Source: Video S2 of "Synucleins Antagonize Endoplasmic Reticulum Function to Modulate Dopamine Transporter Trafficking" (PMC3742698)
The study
The authors use human neuroblastoma SH-SY5Y cells, transfected to express the dopamine transporter (DAT), to test whether alpha-, beta- and gamma-synuclein affect where DAT is found in the cell and how it is trafficked.

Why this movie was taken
It is part of the basic description of DAT in these cells. Live SH-SY5Y cells express DAT tagged with mCherry and are stained with ER-Tracker, a dye for the endoplasmic reticulum (ER); the caption mentions no added synuclein. One optical section is filmed by confocal microscopy. There are three panels side by side; they carry no channel labels, but from the colours and caption they appear to be DAT-mCherry (red, left), ER-Tracker (grey, middle) and the merge (right). Scale bar 5 µm. The printed clock runs from 00:00 to 19:54, apparently min:s, about 20 s per frame over 60 frames; the caption says about 18 min.

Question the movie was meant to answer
Where is DAT in the living cell relative to the ER dye, and does its distribution change over time?

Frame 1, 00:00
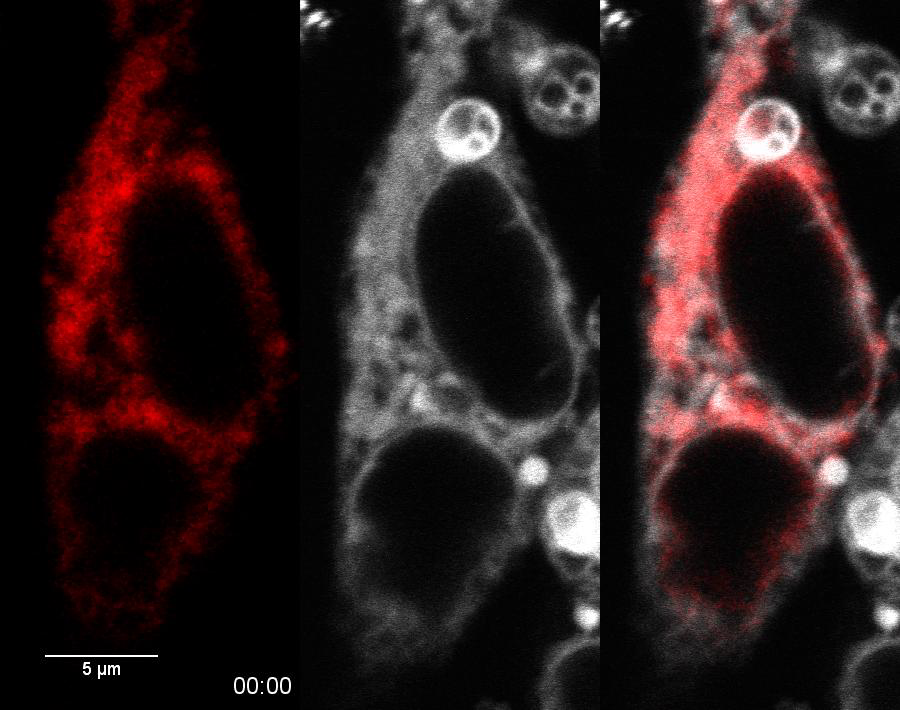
The dopamine transporter (DAT) is a twelve-pass membrane protein that clears dopamine at the cell surface. It is known to fold and assemble in the ER, pass through the Golgi to the plasma membrane, and cycle through endosomes. The movie asks where DAT-mCherry sits along this route relative to the ER dye, and whether that distribution shifts within minutes, as a baseline without added synuclein.

At the start, most DAT in this cell is intracellular. It fills the ER-rich cytoplasm and extends into the tapering process, overlapping the dye broadly, with no continuous surface rim. This fits a large ER pool, perhaps enlarged by overexpression, although one section at this resolution cannot separate ER from closely packed vesicles. Small DAT-rich patches at the cell edge carry little dye and could be post-ER carriers or surface membrane.

The upper void is most likely the nucleus: ER-Tracker outlines its envelope and thin infoldings, and DAT is excluded. The lower void could be a second nucleus, a nuclear lobe or a vacuole; faint DAT just inside its dye-marked border may be out-of-focus cytoplasm. The very bright round body beside the nucleus, with dark inclusions, is probably a dye-accumulating lysosome-like vacuole rather than ER. Dye-stained neighbours lack detectable DAT, consistent with mosaic transfection.

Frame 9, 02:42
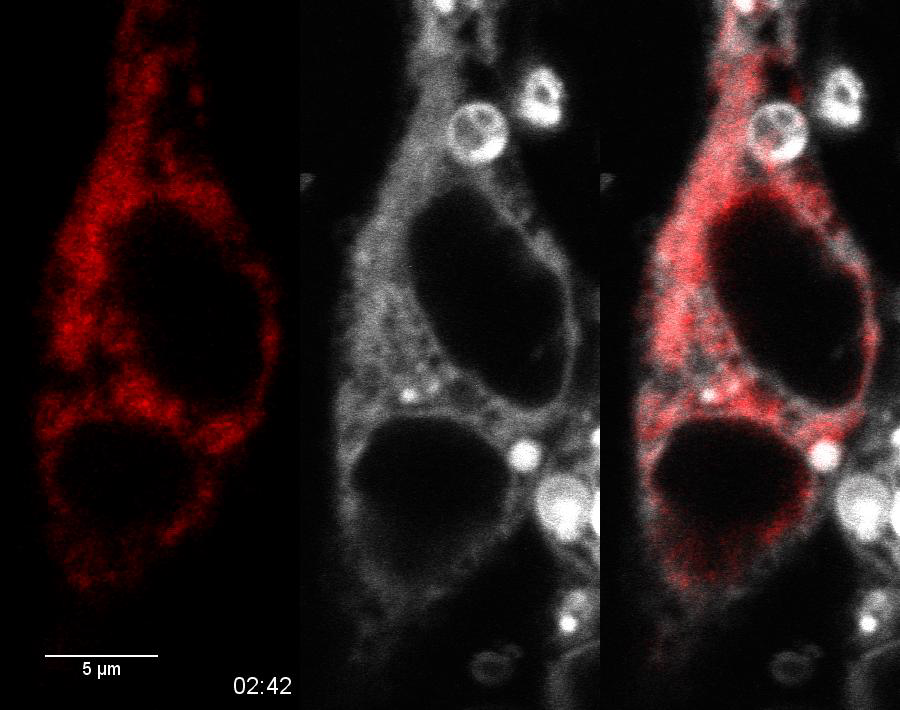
DAT stays mostly in the ER-rich cytoplasm over these 2.7 minutes, with no visible net move to the surface or out of the dye-stained region, so the large intracellular pool looks steady even as the cell around it moves. The presumed nucleus tilts, shortens by about a micrometre and becomes indented on its outer flank, while the lower void shortens. Cytoskeletal forces probably deform both, though focal drift could also change their outlines.

The cytoplasm between the two voids is the most active part. Dark, dye-poor compartments and small dye-bright puncta rearrange from one time point to the next, and DAT fills in around them. This suggests moving vesicles within a shifting ER network, but 20 s sampling is too coarse to follow single carriers. A round dye-bright body also shows on the nucleus's outer flank at 01:00 only, without matching DAT. Appearing and vanishing within one 20 s step suggests an organelle crossing the section rather than one being built.

DAT looks more continuous along the nucleus's outer side, where ER and plasma membrane lie too close together to separate. The DAT fringe inside the nucleus's upper edge is probably out-of-focus signal or channel offset, not nuclear DAT. Inclusions in the lysosome-like body change arrangement, consistent with mobile contents or a shifting focal plane.

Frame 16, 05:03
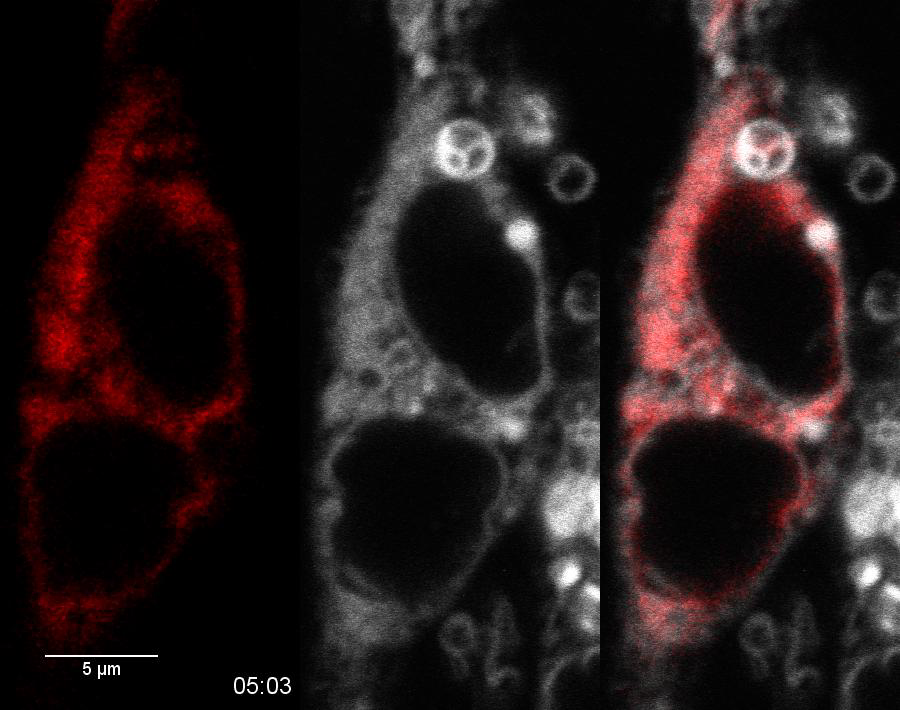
DAT stays in the ER-rich cytoplasm while the cell body shifts by about a micrometre, again with no visible net move to the surface, so the intracellular pool persists through the cell's movement. DAT at the junction of process and soma falls sharply between 04:23 and 05:03, to less than half of its earlier brightness, probably because the process is narrowing or leaving the optical section.

The lower void gains a sharp, nearly closed dye-stained border with a notch on one side, and DAT follows much of that border as a thin band. An ER-continuous envelope would look like this, which favours a second nucleus or nuclear lobe, though a vacuole wrapped by ER remains possible. Its hazy far end has resolved, so the shortening I noted earlier was probably partly a focal effect.

Between the voids, small dye-rimmed compartments with DAT-poor interiors become clearer, perhaps endosomes or lysosomes surrounded by ER. A dye-bright body like the one that flashed at 01:00 returns to the nucleus's outer flank from 03:22, is bright by 03:42 and this time stays, still without matching DAT enrichment. It probably moved into the section and is a dye-accumulating organelle rather than a DAT carrier.

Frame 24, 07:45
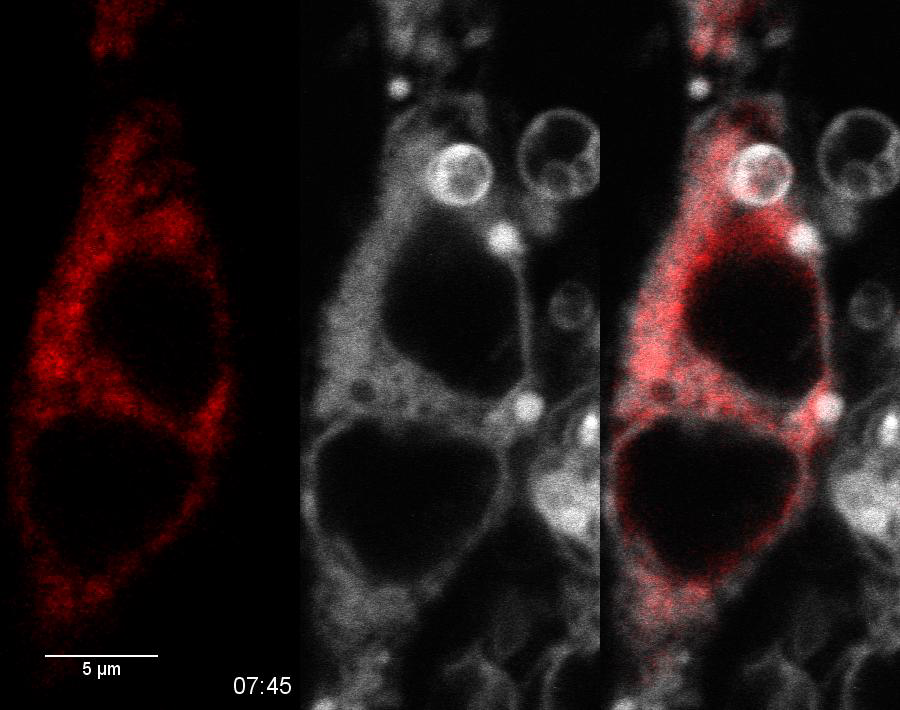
DAT stays in the ER-rich cytoplasm with no visible net shift to the surface, while both voids change shape. The nucleus's section becomes shorter and rounder, its long axis falling from nearly 10 to about 8 µm. The lower void loses its notch by about 06:00, then tapers toward its far end, still within a dye-stained border. Such pliability suits a nucleus or a vacuole, so it does not settle the void's identity. Part of the change is probably a focal shift: the nucleus's upper border blurs as the dye-poor DAT fringe there widens, as expected if a sloping nuclear surface brings cytoplasm above or below into the DAT signal.

DAT brightens only briefly, by about a sixth around 07:05 to 07:25, in the cytoplasmic wedge between the voids on the outer flank, so this is a local fluctuation rather than accumulation. A dye-bright body beside the wedge sharpens by 06:04, another appears between the voids only around 06:24, and the body on the nuclear flank dims and recovers, so these organelles probably move through the section.

The soma begins to shorten: its DAT-filled tip recedes by about 1.3 µm, leaving a gap of nearly 2 µm before the process. Neither DAT nor dye now bridges the two clearly. The connection has probably thinned or left the plane; nothing shows that DAT was selectively removed.

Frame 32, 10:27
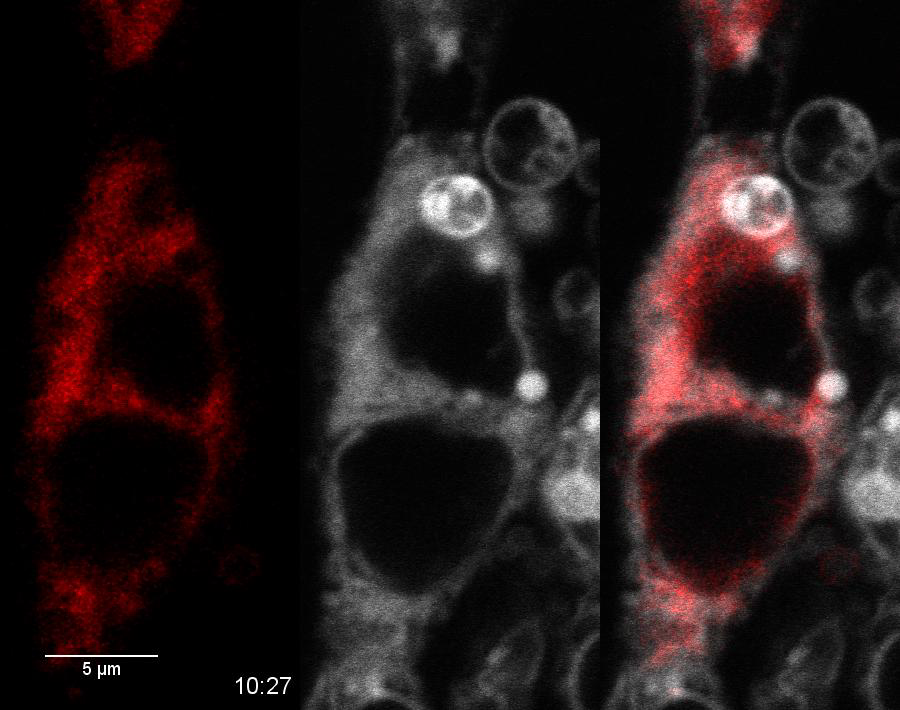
DAT stays in the ER-rich cytoplasm through another 2.7 minutes, with no sustained move to the surface, while the soma keeps shortening. Its tip recedes by nearly 2 µm, the gap before the process widens to just over 3 µm, and the dye-bright bodies on the nuclear flank come closer, from about 7.5 to 6 µm. The nucleus's sharp section also shrinks as the DAT fringe at its upper and inner border widens. Dye haze accompanies part of that fringe, supporting out-of-focus cytoplasm over a sloping nuclear surface rather than DAT entry. The upper flank body dims and shifts inward while the lower one stays bright, so these organelles move or change depth independently. The lower void narrows by about 09:06, then broadens again, keeping its dye-stained border.

At 10:27 a faint DAT ring nearly 2 µm across appears just outside the soma, beside the lower void, with little dye. It is probably a bleb, vesicle or protrusion carrying DAT in membrane outside the ER-rich region.

Inside the lysosome-like body, a dye-bright inclusion develops, looks ring-shaped by 08:46, and later merges into a broader bright area without matching DAT. Mobile membranous contents or a shifting section could produce this.

Thin dye-stained edges now flank the gap. I earlier suggested that the connection had thinned or left the plane; a vacuole-like space displacing cytoplasm, and DAT with it, is also possible.

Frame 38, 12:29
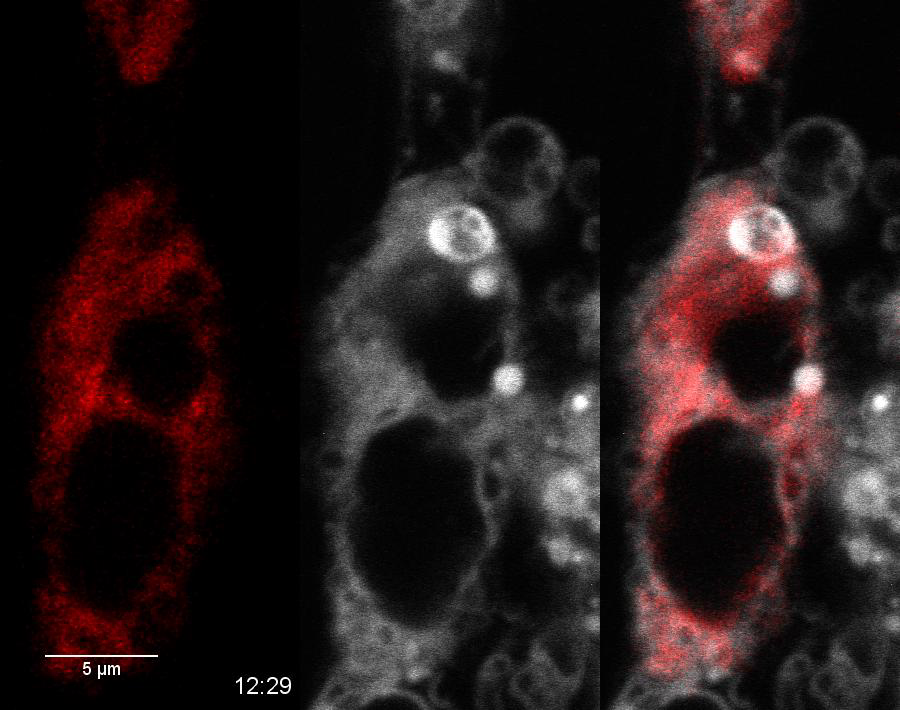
The cell remodels around its persistent intracellular DAT pool, and DAT still shows no net move to the surface. The lower void keeps its shape until about 11:28, then narrows from about 7 to 6 µm while lengthening by more than a micrometre, and DAT-containing cytoplasm broadens along its outer flank. It narrowed reversibly before, so a pliable compartment being squeezed or rotating through the section explains this better than steady shrinkage.

The nucleus's section becomes smaller and rounder. The two dye-bright flank bodies draw closer, from about 6 to 4.5 µm, and the soma's tip recedes by another micrometre and a half, so real compaction probably adds to the focal effect. DAT now leaves a dark hole at the upper body, supporting my view that it is not a DAT carrier.

The gap before the process reaches about 4 µm, and its dye-stained edges now carry faint DAT, far weaker than in the soma. Thin DAT-bearing membrane or cytoplasm therefore still links soma and process. The faint DAT sphere outside the soma acquires a visible dye rim by 11:08 and is gone by 11:48, so it moved or left the section.

Small dye-poor compartments appear beside the lower void, and some carry DAT signal around or across them. They could be DAT-bearing endosomes, though DAT in adjacent or out-of-focus ER could look the same.

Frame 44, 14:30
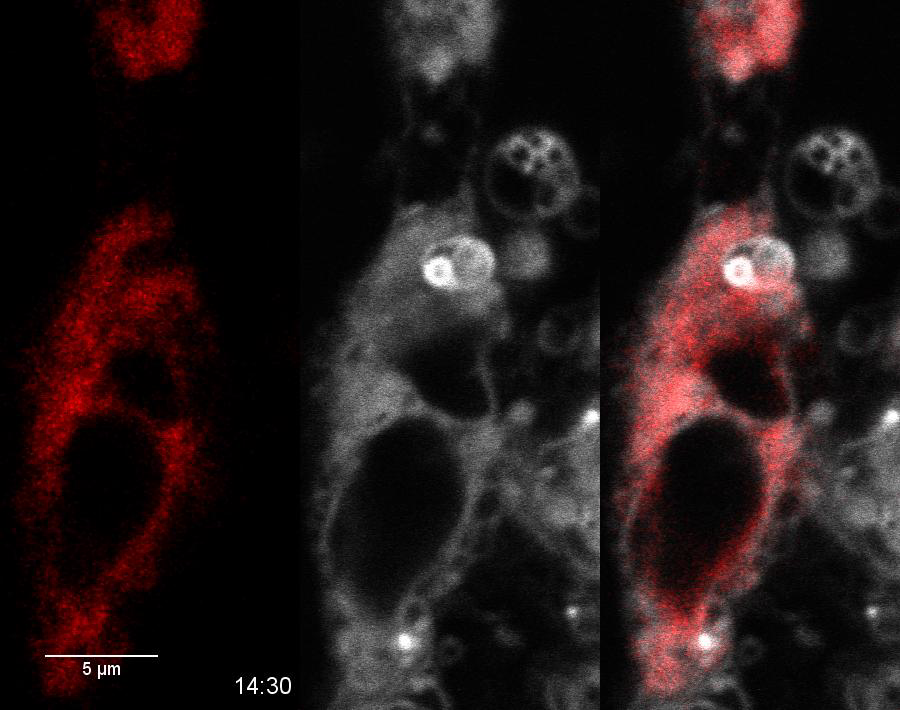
The cell keeps DAT in its ER-rich cytoplasm, again without a visible surface shift, while the compartments around this pool deform. The lower void broadens until about 13:30, then narrows into a tilted oval about 5 µm wide by 14:30. This second reversal argues against steady shrinkage. DAT spreads inside its dye-marked border toward the far end, probably as out-of-focus cytoplasm over a sloping wall. The nucleus's section becomes a small wedge after its outer flank indents by 13:30, consistent with squeezing plus focal drift.

The flank bodies move apart again, to about 5.5 µm by 13:30, and both fade by 13:50, so their spacing is a local, reversible effect. The soma nevertheless goes on shortening: its tip recedes by another micrometre, making about 6 µm since 05:03, while the near edge of the lower void stays in place. Inside the lysosome-like body, dye concentrates by 12:49 into a compact inclusion, ring-like by 14:30. DAT is reduced there, so membrane contents probably reorganise without DAT accumulating.

The DAT-poor gap widens to a little over 5 µm. Thin edges with dye and faint DAT still span it, suggesting a stretched or vacuolated connection rather than a break.

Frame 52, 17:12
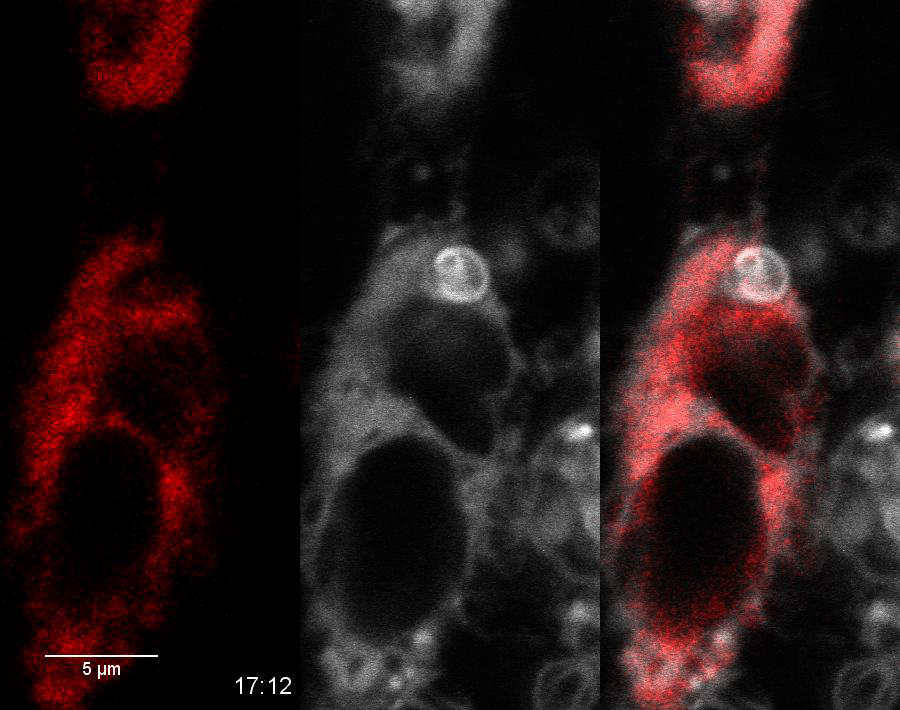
The cell keeps most of its DAT in the ER-rich cytoplasm, with no visible net move to the surface, while its two compartments change outline again. The presumed nucleus, a small wedge until 14:51, presents a much larger dye-bordered section by 15:31, with a notch in its outer flank that comes and goes. Re-expansion within 40 s makes its earlier reduction mostly a matter of tilt or focal depth, even though the soma itself has shortened. DAT haze covers its upper part, and a fainter dye haze accompanies it, as expected for cytoplasm above or below the plane rather than DAT inside the nucleus.

The lower void becomes broader and rounder until about 16:32, then lengthens again while staying wider than at 14:30. The lysosome-like body's compact inclusion fades by 15:51, leaving a dye-rimmed sphere in which uneven bright contents later appear; it moved out of section or reorganised, without DAT accumulating.

The DAT-poor gap narrows by nearly a micrometre by 15:51, then reopens to about 5 µm as soma and process both shift by a micrometre or more in the same direction. Its edges still carry faint dye and DAT. A DAT-poor, dye-poor hollow develops in the process, and small dye-rimmed compartments with bright puncta become clearer at the soma's far end, perhaps vacuoles or endolysosomes entering the section.

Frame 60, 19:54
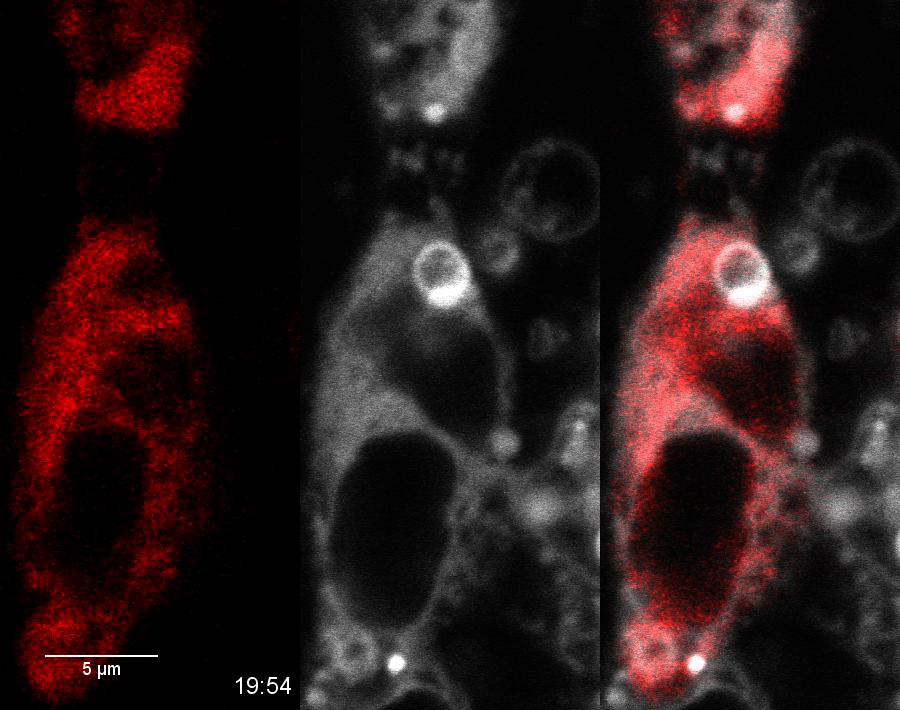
The cell still holds most of its DAT in ER-rich cytoplasm at the end, with no continuous surface rim, but in a more compact soma than at the start. Its shape and compartments changed repeatedly over about 20 minutes without bulk DAT moving outward. DAT in the soma's section ends about a quarter brighter than at 00:00 while the dye is dimmer; a thicker, shortened soma or a shifted plane could explain the gain, and the movie does not show new synthesis. Balanced trafficking could still occur within this pattern, and overlap with the dye does not prove that all this DAT is in the ER.

The DAT-filled ends of soma and process approach each other, narrowing their gap from about 5 to 3.5 µm. The process end advances by about a micrometre, and the soma's tip, after receding a little more, re-extends by about as much after 18:33. This recovers only a small part of its roughly 7 µm retreat. Edges with dye and faint DAT, and dye-bright puncta, still span the gap, favouring a persistent connection. The process gains dye-poor hollows, and DAT stays strongest in the cytoplasm beside them.

The nucleus loses its notch by 17:33, while the lower void narrows by about 1 µm. A dye-bright body returns to the nuclear flank by 19:14. The lysosome-like body's dye gathers into a cap facing the nucleus by 19:34, leaving a darker lumen but no matching DAT enrichment. Its contents probably settled or rotated. Dye-rimmed spheres sharpening outside the soma lack detectable DAT and may be neighbouring blebs or vacuoles entering focus.

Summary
DAT is made in the ER and reaches the cell surface through the Golgi and transport vesicles, then cycles through endosomes. This cell keeps most of its DAT-mCherry inside, in ER-rich cytoplasm around two dark compartments, from 00:00 to 19:54. No continuous surface rim appears, and no bulk DAT moves outward.

The cell around this pool shortens. Soma and process are joined by DAT-containing cytoplasm at 00:00. DAT fades at the junction by 05:03, and the soma's tip then retreats by about 7 µm until 18:13, recovering only about 1 µm by 19:54. The DAT-poor gap reaches nearly 2 µm at 07:45, about 3 µm at 10:27 and just over 5 µm at 14:30, then closes to about 3.5 µm at 19:54 as the process end also advances. The upper compartment, probably the nucleus, shows a much smaller section at 14:30 and a larger one again by 15:31, so tilt or focal depth explains much of that change. The lower compartment narrows and broadens reversibly. Contents of the lysosome-like body rearrange without matching DAT accumulation. Stable DAT distribution could reflect slow traffic or balanced delivery and retrieval.

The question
The movie answers partly. Most DAT overlaps the ER dye broadly throughout (00:00, 05:03, 10:27, 14:30, 19:54), and its overall intracellular distribution persists; local changes follow cell shape and focus. In HEK293 cells, by contrast, wild-type YFP-DAT lies mainly at the surface (PMC5702666), so the large internal pool may depend on this cell type, tag or expression level. The clearest view is 05:03, where DAT follows the dye-stained border of the lower compartment as a thin band. The match is incomplete: dye-bright bodies lack matching DAT, some DAT lies inside dye-marked borders or in dye-poor patches at the cell edge, and a faint DAT ring with little dye lies outside the soma at 10:27. One section of one cell, sampled every 20 s, cannot separate ER from packed vesicles, exclude a minor surface pool, or measure exchange. Nothing here tests synuclein.

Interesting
First, DAT signal extends inside both dark compartments' dye borders, on both sides of the lower one at 19:54. A simple sideways channel shift does not explain this; sloping walls, unequal optical sections or axial channel offset probably do. Dye haze accompanies it in the upper compartment late on, and in the authors' z-stack movie of another cell DAT-rich cytoplasm arches over the dark centre. I am fairly confident it is not nuclear DAT. Z-stacks of this cell, multicolour beads and a lamin marker would test this.

Second, the DAT-poor gap keeps thin dye-stained edges that also carry faint DAT (12:29–19:54), though dye-bright spheres nearby have none, so dye bleed-through does not explain it. A thinned or vacuolated connection with DAT-bearing membrane now seems likelier than a break; part may still lie out of plane. A membrane dye with volume imaging would show continuity, and photobleaching DAT on one side would test exchange.

Third, the lysosome-like body rearranges from multiple dark inclusions (00:00) to a compact bright one (14:30) and a dye cap (19:54), and similar spheres lie outside the cell. Degradation, engulfed material or imaging stress could explain this, and stress could also explain the soma's shortening; my confidence is low. LAMP1 labelling, a pH sensor, and unstained or low-light controls would help.

